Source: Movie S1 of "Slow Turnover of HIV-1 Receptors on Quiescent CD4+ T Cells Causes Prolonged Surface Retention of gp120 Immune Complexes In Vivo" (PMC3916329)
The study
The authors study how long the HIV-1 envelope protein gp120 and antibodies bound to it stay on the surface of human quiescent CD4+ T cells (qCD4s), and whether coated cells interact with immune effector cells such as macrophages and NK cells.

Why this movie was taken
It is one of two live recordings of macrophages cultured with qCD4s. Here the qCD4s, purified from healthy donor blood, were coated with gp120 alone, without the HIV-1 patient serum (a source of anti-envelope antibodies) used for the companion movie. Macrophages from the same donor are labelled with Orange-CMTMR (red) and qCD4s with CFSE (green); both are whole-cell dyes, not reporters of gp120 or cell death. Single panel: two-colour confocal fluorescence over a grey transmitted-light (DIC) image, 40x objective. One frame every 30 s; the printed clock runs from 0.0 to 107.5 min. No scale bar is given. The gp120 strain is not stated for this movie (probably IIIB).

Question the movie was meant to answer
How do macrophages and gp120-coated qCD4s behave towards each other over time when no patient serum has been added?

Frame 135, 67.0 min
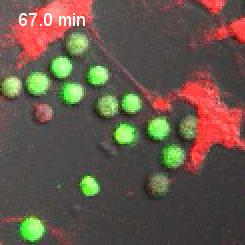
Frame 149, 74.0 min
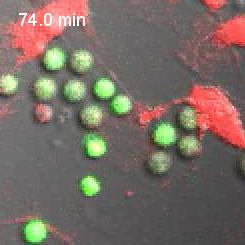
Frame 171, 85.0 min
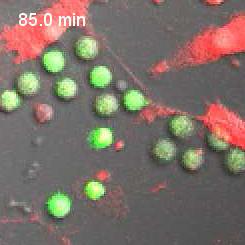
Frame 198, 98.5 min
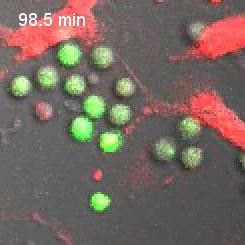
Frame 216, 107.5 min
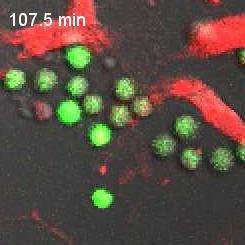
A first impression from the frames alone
A qCD4 turns pale at arm contact and then carries a macrophage-derived CMTMR spot for over half an hour. Seen: the cell is bright and abutting the arm at 70.5 min and pale by 71.5 min. The arm then withdraws, and from about 76.5 min a compact CMTMR spot stays on one side of the T cell to the end of the movie. Inference: the macrophage left a patch of membrane or cytoplasm on the T cell, and the contact may have coincided with membrane damage. This would be transfer without added antibody. One cell cannot show causality, and other qCD4s pale without contact.

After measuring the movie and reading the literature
Red remnant beside a suddenly pale T cell
One T cell touching a macrophage's arm lost about half of its green signal between two frames, and a small red piece left at that spot as the arm withdrew stayed beside the cell for 32 minutes, but it kept its place in the image when the cell moved, so the cell was not shown to carry it.

The first reader proposed that a macrophage arm left a piece of itself on a resting, gp120-coated T cell, and perhaps damaged it. The claim needs the red piece to travel with the T cell. In the one cell available that test came out against it, so this replaces my first conclusion.

While the arm still retracts, between frames 149 and 151, the T cell moves 12 px down the image, more than its own radius. The red peak stays at the former arm tip. Over the next 32 min the cell wanders over 5 px in each direction and the spot does not follow: smoothed correlations are 0.17 and -0.01. The likeliest account is a remnant stuck to the dish where the arm tip was, with the T cell lying against it. Attachment is not fully excluded, because a cell can pivot about a tethered piece and early red may still be the arm.

The spot itself is real. It exceeds a clear threshold in 47 of 66 frames at the arm side; isolated pale control cells do so in 33 of 351 cell-frames, and 0 of 9 control segments match it. An earlier count with a lower threshold was not discriminating. The same macrophage's processes visibly bead and break, and pieces lie against two bright T cells, one of which later parts from its piece. Macrophage origin is inferred from colour and place; membrane and cytoplasm content are untested.

The sudden paling is also real: green drops from 0.87 to 0.38 of a steady neighbour in one frame during contact. Its cause is untested. Dye loss through a leaking membrane and a shift out of the confocal slice remain possible, as no death dye or z-stack exists. Contact is not required for paling: one cell, C, fell to 0.53-0.70 of the field median, 38-48 px from macrophages. A second cell I had cited did not survive correction. Several other fading cells were near macrophage signal, so no contact-free rule or contact effect can be claimed.

Movie S2 gave no repeat (0 of 1 movie), but its cells are engulfed or held. The paper uses this movie only to show no phagocytosis; Figures 4 and 5 and Table S1 do not report the event. Figure S5a could not be opened. The nearest paper opened, PMC11031382, already shows verified macrophage-to-CD4 T cell transfer. This movie adds nothing established to it, and I score it low.

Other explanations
1) Remnant attached to the T cell surface (membrane or cytoplasm deposit, trogocytosis-like), about 0.25. For: constant side, overlaps rim for 32 min, appears at arm withdrawal. Against: does not follow the cell's hop or later movements. A fixed cell-remnant-glass tether with the cell pivoting is possible. 
2) Red autofluorescence or dye leak in a dying T cell, about 0.07. For: pale cells look slightly reddish; control cells pass the low threshold often. Against: compact, at the former arm tip, 0 of 9 control segments similar. 
3) Compression artefact, about 0.03. Against: persistence at one place. 
For the paling: membrane leak with loss of CFSE, about 0.55; movement out of the confocal slice as the arm touched or lifted it, about 0.4; DIC contrast was nearly unchanged but does not separate the two. Whether the arm caused either is not testable from 1 cell.

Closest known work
PMC11031382 (opened in passages), nearest: human macrophages transfer CD32, HLA-DR and other receptors in spots to autologous CD4 T cells by contact; live imaging used 293T donors and SupT1 targets with antibody added. Same: macrophage and autologous CD4 T cell, spot after protrusion contact. Differs: verified transfer, membrane markers, no transfer of nucleocytoplasmic SAMHD1; here the dye is cytoplasmic and attachment failed its test. Left as new: nothing established, only the gp120-coated setting. 
PMC3442097 (opened): antibody-dependent CFSE loss with membrane passing from target to monocyte; opposite direction. 
PMC3022012 (abstract only): antibody-dependent macrophage trogocytosis of B cells, opposite direction. 
PMC11473597 and PMC9786993 (abstracts only): migrating cells leave vesicles on retraction fibres; the closest to a remnant on the glass.

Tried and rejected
Withdrawn after re-checking: remnant on the T cell as the leading reading (spot does not follow the cell); '65 of 66 frames' (threshold too low); cell E as contact-free paling; the statement in my first version that the movement test was undecided. Rejected: global gain change as cause of the step. Limits: a check's rim comparison mixed bright and pale cells and is replaced by a check, which uses isolated pale cells. Manual seeds in a check: A, D, F and H lie within about 7-18 px of macrophage signal around their decline, B comes close during it, N drifted to another cell; they do not give a contact rate. Automatic tracks were broken and display gain jumps near frames 120-122, so no rate is claimed. The step detector's only other hit was an image-edge track. My substrate control spot in a check was unusable. Movie S2: no repeat seen.

